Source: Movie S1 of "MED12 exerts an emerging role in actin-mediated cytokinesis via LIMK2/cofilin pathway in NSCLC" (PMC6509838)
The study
The authors knock out MED12 with CRISPR-Cas9 in human lung adenocarcinoma cell lines (PC9 and SPC-A1), put it back with lentivirus, and examine what this does to cell growth, cell division and the actin cytoskeleton.

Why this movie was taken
It is the wild-type (MED12-WT) control, to be compared with a separate movie of MED12-knockout cells. The related figure gives the cells as PC9. Single panel, grey-scale transmitted light (the methods state differential interference contrast); no fluorescent marker or colour is described for this movie. Cells were kept on a glass-bottom dish at 37 °C and 5% CO2 and filmed with a 40x dry lens on a CV1000 microscope. The methods state one image every 5 min; the 28 frames would then span about 2 h 15 min, but no clock is printed and it is not certain that every image was kept. No scale bar is visible in the frames supplied.

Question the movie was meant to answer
Do cells with normal MED12 divide during the recording, and if so, how does division proceed, how does it end, and how long does it take?

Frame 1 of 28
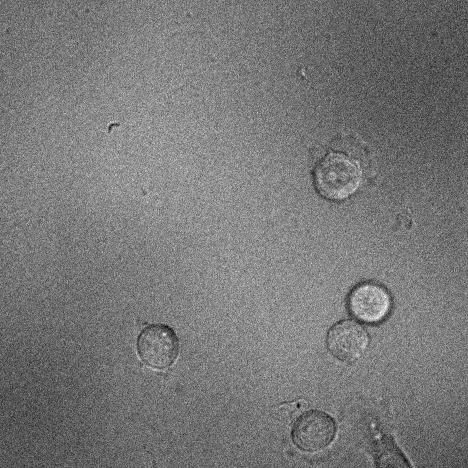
These are human lung adenocarcinoma cells with intact MED12, a subunit of the Mediator kinase module that links transcription factors to RNA polymerase II. Any effect of MED12 on division would therefore probably act through the genes it regulates, including those that shape actin. Adherent cells normally spread on actin-rich lamellae anchored by adhesions. At mitosis they dismantle most adhesions, and cortical actomyosin and osmotic pressure round them up; after anaphase, RhoA drives an actomyosin ring that pinches the cell in two, and abscission finally cuts the bridge between the daughters. The movie asks whether control cells complete this sequence, and how fast.

At the start the cells are sparse and most are round. Rounding alone does not prove mitosis, since freshly plated or poorly attached cells look the same, and I see no clear metaphase plate or cleavage furrow. The uppermost cell has a round body with a thin, ruffled skirt along one side, so it keeps some hold on the glass; it may be starting to spread or retracting. Two round cells touch lower down, one more refractile and probably sitting higher; they could be sisters or just neighbours. Only the cell at the lower edge is clearly elongated and spread.

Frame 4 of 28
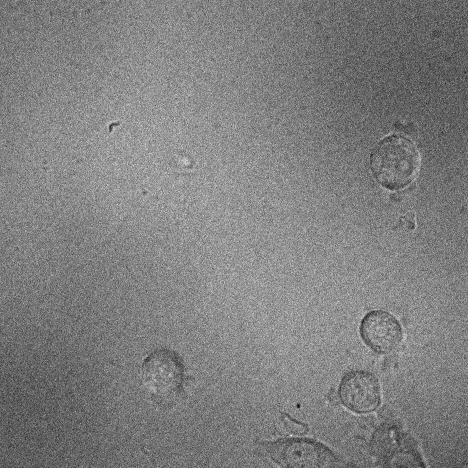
The cells are settling, spreading and crawling, and none has divided: every cell seen at the start is still single. The round cell near the lower edge flattens into a tapered shape with a visible nucleus and nucleolus. That points to an interphase cell building adhesions and probably extending its edge by Arp2/3-driven actin assembly.

The refractile cell loses its brightness and small ruffles appear beside it, as expected if it sinks and attaches. It also parts from its neighbour with no bridge visible, so kinship remains unproven. The uppermost cell has moved about one diameter while debris stayed put, and its ruffles shift around its margin. Its rounded internal bodies look like nucleoli, arguing against metaphase. The left cell briefly elongates, then rounds again with ruffles, so rounding here is reversible and need not mean mitosis.

At 5 min per image this crawling would be fast for carcinoma cells, so the real interval may be longer.

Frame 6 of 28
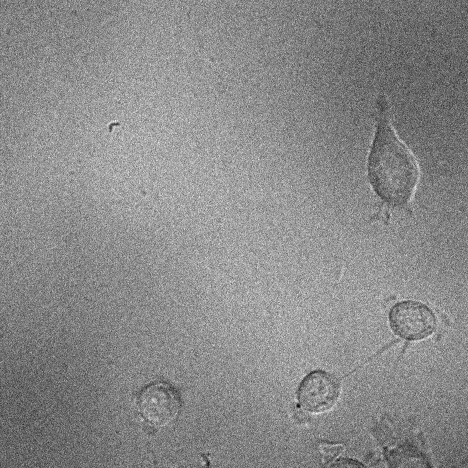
The lower pair are probably sister cells that divided before filming and are still joined. A thin thread links them and lengthens as they crawl apart, their centres going from about one and a half to nearly three cell diameters. An intercellular bridge awaiting ESCRT-III-driven abscission would look like this, with migration pulling it taut. The frame 4 note found no bridge, so the thread may have been too faint to see then, or it may be a membrane tether left by contact. I see no midbody bulge, and the upper partner also trails a second, free-ending strand resembling a retraction fibre, so kinship stays unproven.

The uppermost cell stretches from round to spindle-shaped with ruffles at both ends, then to a teardrop with one long narrow process. No furrow appears, so this is probably competing protrusions in an interphase cell resolving into an asymmetric shape, rather than anaphase elongation. The left cell moves but stays round, and no cell has visibly entered division.

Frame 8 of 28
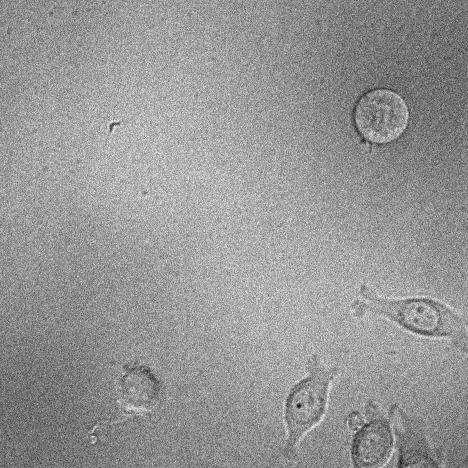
The uppermost cell has probably entered mitosis. Within one frame it pulls in its long process, loses its ruffles and becomes a smooth sphere, leaving only a short strand that is probably a retraction fibre. By the next frame, the granular central region gives way to a faint bar, a possible metaphase plate with the nuclear envelope gone, though the noise leaves this uncertain. Cdk1 activity typically drives such rounding by dissolving focal adhesions while RhoA-driven cortical tension and osmotic pressure build. The left cell's earlier rounding was ruffled and reversible; this cell looks smoother and larger. The frame 6 asymmetry was therefore probably its last interphase shape. Reaching metaphase this quickly would again suggest more than 5 min per frame.

The thread between the lower pair is no longer visible, and both cells spread into spindles with clear nuclei and nucleoli. Sisters re-spreading in G1 after abscission would look like this, but so would neighbours whose tether snapped. The left cell now trails a bulb-tipped strand that it did not have at frame 6. This could be a retraction fibre, but a loose curved fragment lay within two cell diameters at frame 6, so the cell may instead have picked up debris.

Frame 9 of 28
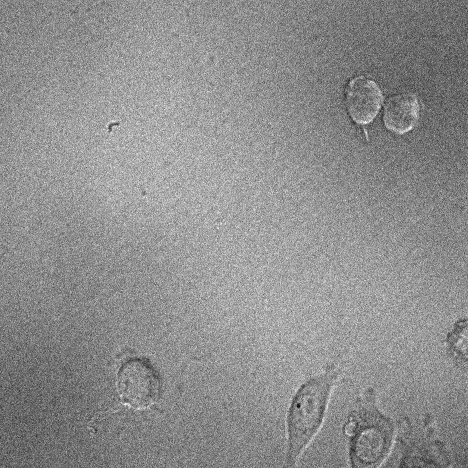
The uppermost cell has divided: its sphere is replaced by two smaller, similar-sized cells touching at a narrow point, so the mitosis suggested at frame 8 was real. The daughters lie on either side of the faint bar, as expected when the spindle pulls sister chromatids apart across the plate and sets the furrow between them. RhoA-driven actomyosin constriction probably did the cleaving, though anaphase and furrowing fell between frames. One daughter keeps a short strand, probably the mother's retraction fibre, which may guide re-spreading. Both remain rounded with no clear nuclei, fitting telophase or very early G1. Their contact could hide an intercellular bridge, so abscission is unproven.

Rounding to cleavage took about two intervals. Ten minutes would be very short for a human cell, strengthening the case for longer spacing.

At the right edge, the spindle-shaped cell has probably retracted into a ruffled, rounded body, more like motile rounding than mitosis.

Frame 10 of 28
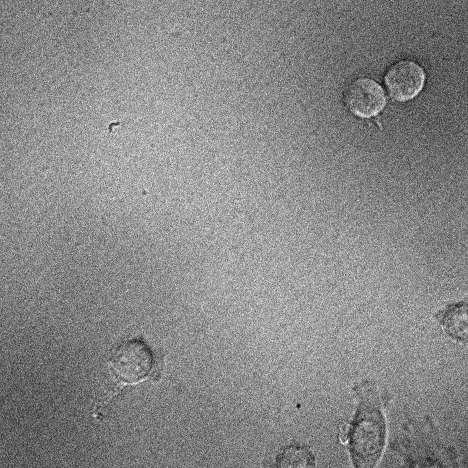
The new daughters have finished separating their bodies but have not yet begun to re-spread. Both have become smooth, nearly equal spheres, where one was oval and the other slightly angular just after cleavage. Cortical tension probably evens out as the contractile ring finishes its work, while adhesions remain too sparse to flatten the cells. The pair has swung by roughly 40 degrees yet still meets at one narrow point, as expected if a midbody bridge acts as a hinge. Simple adhesion could also hold them, so abscission remains unproven. Short strands beside one daughter are probably remaining retraction fibres that could hold it to the glass. Clear nuclei are still not visible.

The lower spindle-shaped cell has withdrawn toward the lower edge and now shows a rounded margin, probably rear retraction during crawling rather than mitosis. The left cell also moves, and its bulb-tipped strand shifts with it, so that tip is not firmly anchored.

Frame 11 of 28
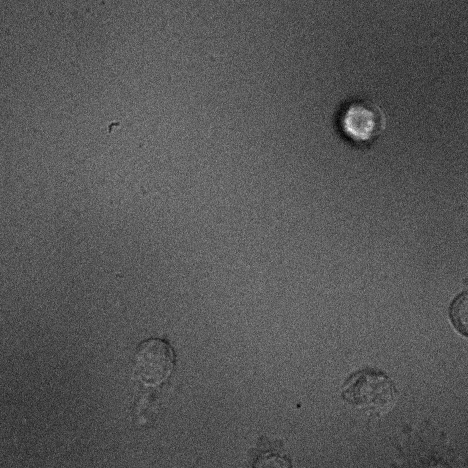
The two daughters no longer lie side by side. A single, strongly refractile round body now sits where they were, about two-thirds of a cell diameter from the nearer daughter's last position, with a thin curved rim behind one edge. Probably the pair has rolled so that one daughter rides over the other, the rim being the lower one's margin. Weakly attached early-G1 cells joined by a flexible bridge or adhesion could tip this way. Debris on the glass stays sharp, so the brightness probably reflects a raised cell.

One daughter could instead have detached and drifted off. Fusion by bridge regression is less likely, since the bright core is no larger than one daughter, but I cannot exclude it. Completion of division therefore remains unproven.

The lower spindle cell stays at the lower edge, now rounded with ruffles. Its neighbour, the lower right cell, which has carried a small folded lobe on one side since frame 7, gives up its elongated shape, crawls up from the edge and shortens into a folded oval. The left cell has moved on, trailing a thicker tail. All three fit motile reshaping rather than mitosis.

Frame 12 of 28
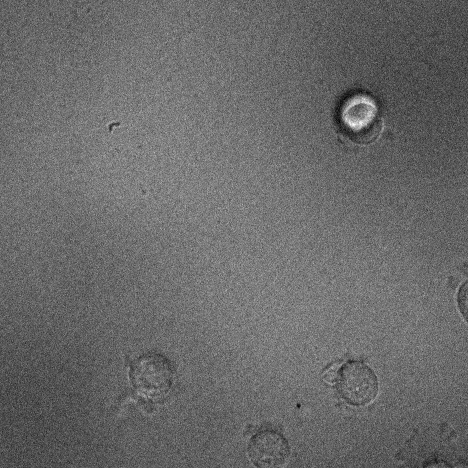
The two daughters probably remain stacked. The raised one is shifting over a sister that holds its place, so the interpretation made at frame 11 now looks stronger. The refractile body has moved about a third of a cell diameter, while the thin rim behind it barely moves and now shows a broader arc, with a curvature that fits a round cell of daughter size. That makes loss of one daughter or fusion less likely, although a bleb or thin lamella from a single cell could look similar. The lower daughter has probably kept or regained some adhesion, while its sister still rests on it, held by a bridge or cell contact that cannot be seen here. The upper body's oval centre could be a re-forming nucleus, but defocus could mimic it. Abscission remains unproven.

The lower right cell has rounded up but keeps its folded side lobe, and the left cell's tail has shortened. The former spindle cell moves back up from the lower edge as a rounded, ruffled cell. Such quick, reversible changes favour motile reshaping over mitotic entry.

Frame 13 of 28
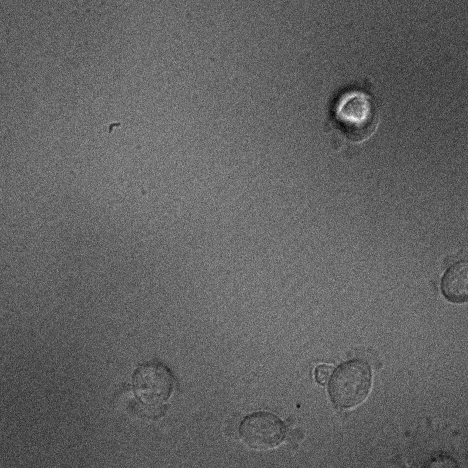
The two daughters probably still sit stacked, and they now move more nearly as a unit. The refractile upper body and the rim beneath it shift the same way, by roughly a tenth to a fifth of a cell diameter, whereas over the previous interval the upper one slid across its sister. Shared movement fits a bridge or cell-cell adhesion coupling them, but a single cell with a thin margin would also move this way, so completed abscission remains unproven. Faint ruffles have appeared around the lower margin, perhaps the first actin-driven protrusions as adhesion returns in G1. The upper body's core has gone from oval to angular, so it is a weak guide to a re-forming nucleus.

The other cells keep moving without dividing. The lower right cell becomes teardrop-shaped, and the lobe on its side is now rounded and sharply outlined. That lobe has stayed on the same side through several changes of body shape since frame 7, which fits a persistent membrane fold better than a bleb, since blebs usually retract within minutes. The cell near the lower edge has become oval with ruffles at both ends, again favouring interphase motility over mitotic rounding.

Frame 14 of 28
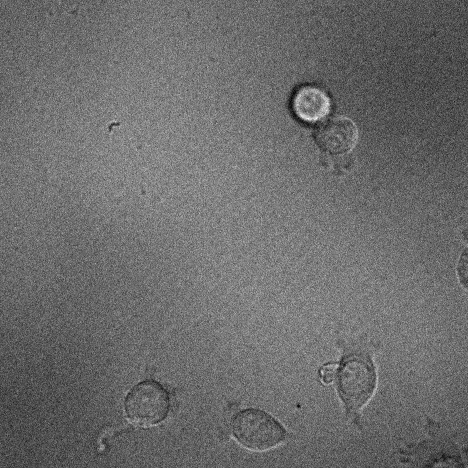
The two daughters have come off their stack and lie side by side, which confirms that the refractile body and the rim beneath it were two separate cells. That rules out both loss of a daughter and fusion by bridge regression up to this point. The raised daughter has moved about one cell diameter, its sister roughly half that, and they still meet at a narrow contact. A persisting midbody bridge or simple adhesion could hold them there, so abscission remains unproven.

The daughters are re-attaching unevenly. The lower one shows internal detail, possibly a re-forming nucleus, and ruffles on the side away from its sister, probably Rac- and Arp2/3-driven protrusion as it enters G1. The other stays spherical and refractile, so it is probably still poorly attached. The lower pair looked much like this at the start of the movie, touching with one cell raised, which fits their being recent sisters too.

The lower right cell now has ruffles at one end and a tapered tail at the other, as in polarised migration. The lobe on its side is smaller and wrinkled but still there, as a membrane fold carried along by the cell would be. The left cell again carries a bulb-tipped strand, but remains undivided.

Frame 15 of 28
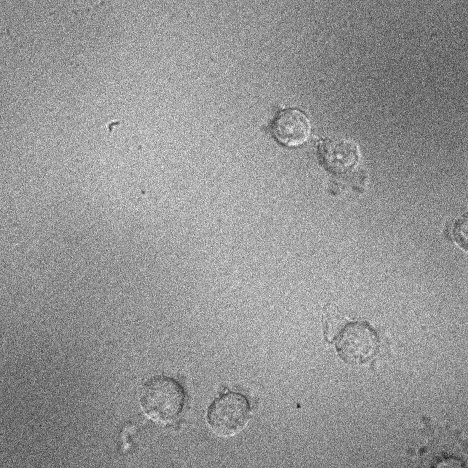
The daughters are now pulling apart, and a thin connection has come into view between them. Their centres go from about one to one and a half cell diameters apart, and a short, slightly beaded strand spans the new gap. This is the best candidate so far for an intercellular bridge left by the contractile ring, though it could be a retraction fibre or adhesion tether. No midbody can be identified and the strand is still there, so abscission remains unproven.

The formerly raised daughter has lost its strong refractility, as expected if it has settled onto the glass, and it puts out small protrusions away from its sister. The other daughter keeps ruffling on its own outer side. Such outward, probably Rac-driven protrusion would let the returning adhesions stretch the link.

The lower right cell loses its tail and rounds, while its side protrusion opens into a thin, elongated loop, favouring a folded membrane sheet over a bleb. The oval cell near the lower edge also rounds but keeps a small protrusion, so neither looks clearly mitotic.

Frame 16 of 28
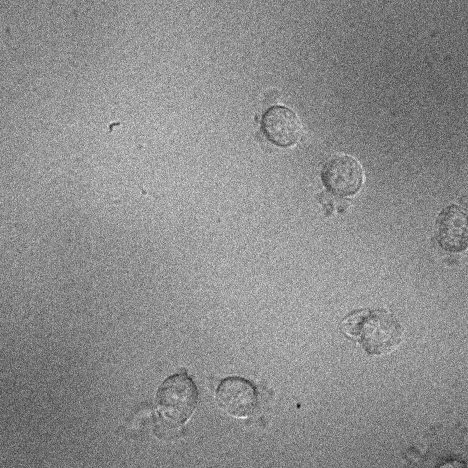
The daughters keep separating, and the link between them has either broken or become too thin to see. Their centres go from about one and a half to nearly two cell diameters apart, and no strand crosses the gap. The upper daughter keeps only a small point facing its sister, possibly a bridge remnant or a retraction fibre. This could be abscission, in which ESCRT-III cuts beside the midbody, but the lower pair's thread also faded from view, so a snapped tether or hidden bridge remains possible. Both daughters ruffle on their outer sides, so protrusion probably still drives them apart, yet their bodies stay round and re-spreading in G1 has barely begun.

The lower right cell crawls over half a diameter, and its thin loop becomes a broad, pointed veil joined to the body. This supports a membrane sheet rather than a bleb. The left cell turns oval, with ruffles at one end, and shows no furrow, so motile reshaping remains likelier than division.

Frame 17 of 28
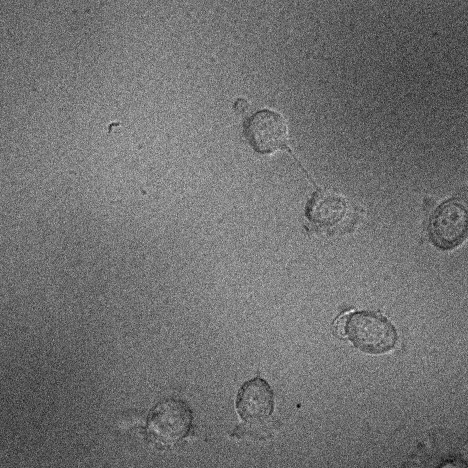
The daughters are still joined, so the possible abscission raised at frame 16 had not happened; the link was probably just too faint or out of focus to see. A straight, thin thread, a little longer than one cell diameter, now crosses the whole gap, and the bodies had not touched again to form a new tether. It rises from a small cone on the upper daughter, as expected of an intercellular bridge under tension. With no midbody bulge visible, a membrane tether remains possible.

The centres are now more than two cell diameters apart. The lower daughter has begun to re-spread, with a thin, ruffled skirt on its far side and an oval outline inside that is probably its re-formed nucleus. Its sister stays rounder, with a small outward bleb or membrane loop. Returning adhesion and actin-driven protrusion therefore probably pull the link taut before it is cut.

The right-edge cell shows nucleolus-like bodies, favouring interphase, and no other cell shows a furrow.

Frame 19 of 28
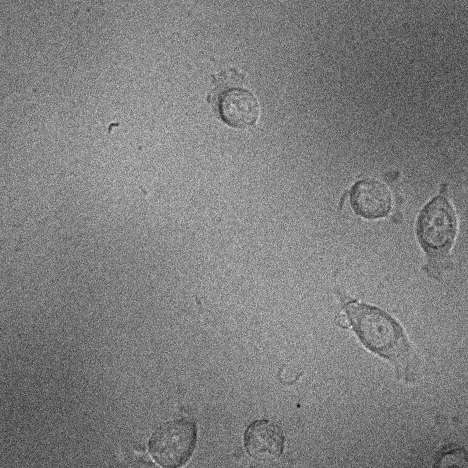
The daughters' bridge has probably been cut, but one frame without it is not proof. The thread first lengthens and stays straight across the whole gap, as the cell centres go from about two and a half to more than three cell diameters apart. It then disappears as the separation reaches about four. In that last step neither daughter recoils: the upper one keeps receding at about its earlier pace, while the lower one, which had become a tapered oval, rounds up and moves nearly a diameter sideways, across the thread's line and toward its own ruffles. Its shift is therefore better read as crawling than as release from tension. ESCRT-III-driven abscission or mechanical rupture could both end the thread, but it has faded and returned before. In HeLa cells, daughters stop moving apart about 10 min before abscission (PMC9730121); no such pause is visible here, although a short one would be missed at this frame spacing. The curved strand beside the lower daughter coexisted with the thread, so it is not clearly a recoiled bridge end.

Both daughters now show internal nuclear detail and keep protrusions on their outer sides, so G1 nuclear rebuilding and actin-driven migration probably overlap the end of cytokinesis.

The right-edge and lower right cells elongate with thin, ruffled ends and visible nucleoli, confirming interphase spreading. The cell near the lower edge rounds smoothly, but mitosis is unproven.

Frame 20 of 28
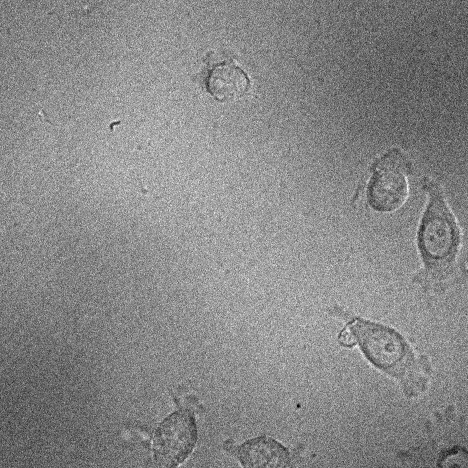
The daughters now behave as two independent cells, which strengthens the case that their bridge has been cut. No thread returns as their centres go from nearly four to almost five cell diameters apart, although one too thin to see cannot be excluded. The upper daughter crawls about two-thirds of a diameter behind its ruffled edge, away from its sister. The lower one gathers scattered protrusions into a broader ruffled cap, probably as Rac- and Arp2/3-driven actin assembly becomes polarised in G1. Its curved strand travels with it on the sister-facing side, so it is attached to the cell, perhaps as a rear membrane fold or bridge remnant. Both bodies stay rounded, so re-spreading lags behind motility.

The smoothly rounded cell near the lower edge broadens and puts out small protrusions on both sides, making the mitosis left open at frame 19 unlikely. The right-edge and lower right cells keep clear nuclei and nucleoli, as interphase cells do, while their ends remodel.

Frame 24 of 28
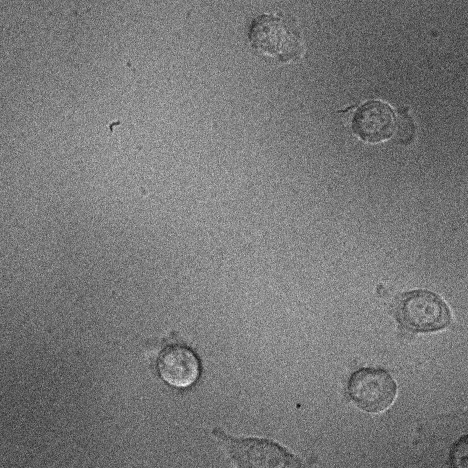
The daughters now migrate independently, further supporting separation. They stay nearly five diameters apart at first, then come back to about three with no thread visible, so their paths are no longer simply divergent. Recoil through an unseen tether is unlikely but not excluded. The upper daughter briefly stretches into a tapered, ruffled shape, then rounds again, so its G1 adhesions are probably still weak. The lower one shifts its ruffled lamella to a new side and shows a clearer nucleus, perhaps with a nucleolus. It still carries a strand, perhaps a bridge remnant or retraction fibre.

Both right-hand cells round abruptly. The upper soon broadens with a clear nucleus and nucleoli, indicating reversible interphase rounding. The lower stays spherical and becomes smoother, but hints of a nucleus remain and no plate is visible, so mitosis is unproven.

The left cell elongates behind a ruffled front, with its strand reaching out from its flank, then snaps into a refractile sphere nearly one and a half diameters forward. The strand is not visible on the sphere, though it may be out of focus or folded against it. That could be mitotic entry or rear release during crawling; its remaining ruffles and these cells' reversible rounding leave this open.

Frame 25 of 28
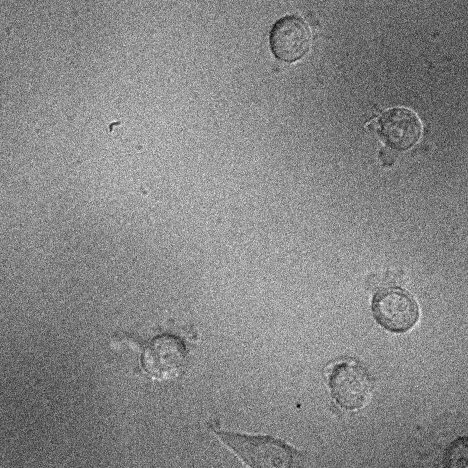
The left cell was probably rounding during crawling, not entering mitosis: within one frame it loses its refractile, spherical outline and becomes irregular, with ruffles on several sides. That favours rear release followed by renewed actin-driven protrusion over the mitotic entry left open at frame 24. A long, curved strand also reappears on the flank where it lay before the cell rounded, so it is probably the same structure coming back into view rather than a new protrusion. The lower right cell likewise exchanges its smooth rim for a ruffled skirt, making mitosis unlikely there too.

The daughters remain about three diameters apart with no thread visible, still consistent with completed separation. The upper one draws in its ruffled margin and becomes a smooth oval with nuclear detail, so its hold on the glass is probably still weak. Its sister loses the broad lamella and forms a pointed, folded protrusion where the strand had been. The strand may have been drawn into this fold, which would favour a membrane process over a severed bridge end.

The right-edge cell rounds yet keeps nucleolus-like bodies, and the cell at the lower edge stays spread with a clear nucleus, so both look interphase.

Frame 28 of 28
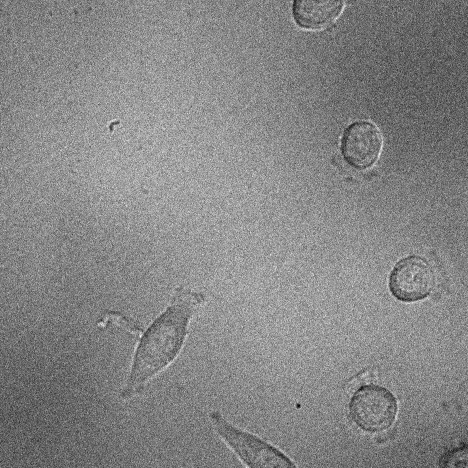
The control cells end the movie having completed one visible division. Its daughters keep crawling separately, and no thread reappears between them. The upper daughter moves partly out past the field edge while its sister ends about one diameter from where it was, yet both stay mostly rounded, so G1 re-spreading remains incomplete. The sister absorbs its folded protrusion, becomes smooth, then ruffles again. This favours a reusable actin-rich membrane process over a severed bridge end.

The left cell settles the doubt about its rounding: it flattens within one frame and over the next two lengthens into a spindle, as adhesion and protrusion would produce, keeping its side strand. The right-hand cells alternate between ruffled and smoother outlines without a plate or furrow.

Rounding to cleavage took about two intervals, and the thread vanished about ten later: roughly an hour at 5 min per image, longer if images were dropped. The daughters have separated, but ESCRT-III cutting and mechanical rupture cannot be distinguished here.

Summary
These MED12-WT lung adenocarcinoma cells crawl by ruffling protrusion, probably actin-driven, and reversible attachment, and one of them divides. For mitosis, a cell normally drops its adhesions and rounds, segregates its chromosomes, cleaves with an actomyosin ring, then cuts the remaining bridge. Times assume 5 min per image, which is probably too short.

From 0 to about 25 min, the cells settle, spread and move, and the uppermost cell stretches into a teardrop. Meanwhile two touching round cells, probably sisters from a division before filming, crawl apart on a thin thread (frames 5–6) that is gone by frame 8, when both have spread. The uppermost cell rounds at about 30 min, shows a possible metaphase plate at 35 min, and is two similar-sized daughters by 40 min (frame 9). From 50 to 60 min one daughter rides over the other; by 65 min (frame 14) they lie side by side. They then crawl apart, showing a thin connection at 70 min and a taut thread at 80 min, which is gone by 90 min (frame 19). Nuclear detail is already visible by then. The daughters stay separate and mostly rounded until 135 min. The other cells alternate between rounded and spread shapes without visibly dividing.

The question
Yes: one cell with normal MED12 divides. The movie answers the question only partly. Frames 7–9 show rounding, a possible plate and two daughters; anaphase and furrowing fall between images. Frames 15–19 show the daughters pulling away from each other, with a thread that stretches and disappears, and frames 20–28 show two separate cells. Division therefore ends in two daughters that move independently. Whether the bridge was cut by abscission or ruptured is not shown, and a thread too thin to see cannot be excluded. The lower pair repeats the last steps, from one cell raised on its neighbour to a stretched thread to separate cells, so this ending is probably not peculiar to one division.

Rounding to cleavage takes about two intervals (between one and three, 5–15 min), and thread loss follows about ten intervals later (50 min), roughly an hour in total. That mitosis is unusually short for a human cell. In the study's LifeAct-GFP wild-type movie, two cells stay round for about seven images before furrowing, so images here are probably more widely spaced than in that movie. The count of images is secure; the minutes are not. In the knockout movie, two early divisions also go from round to two daughters in about three images, so cleavage itself is not obviously slower there. One complete division cannot give a typical rate or show what MED12 does.

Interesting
The daughters protrude on their outer sides while the thread lengthens, and it vanishes while they are still moving apart, with no recoil of either cell. Migration may have ruptured the bridge, as in human fibroblasts whose ESCRT pathway has stalled (PMC5823655). In HeLa cells, by contrast, pulling delays abscission, which follows a release of tension (PMC9730121), and a brief release could have been missed here. The order of events is moderately secure; cause is not. Test: inhibit Rac or Arp2/3, or confine daughters on micropatterns, with tubulin and CHMP4B markers and an image every minute.

The left cell carries a strand, often bulb-tipped, in most frames from 7 to the end, despite crawling and changing shape. It moves with the cell, so it is poorly anchored for a retraction fibre. It could be a membrane process, an inherited midbody remnant, or debris, since a loose curved fragment lay nearby just before it appeared. Its recurrence is fairly certain, its identity is not. Test: label membrane with CEP55 or MKLP1 and follow the strand.

Non-dividing cells repeatedly round and re-spread, while the daughters travel several diameters still mostly rounded. Weak or rapidly recycled adhesion could explain both, as could recent plating. Rounding is clear; the cause is a guess. Test: image paxillin and LifeAct at defined times after plating, on fibronectin and on bare glass, with a cell-cycle reporter.

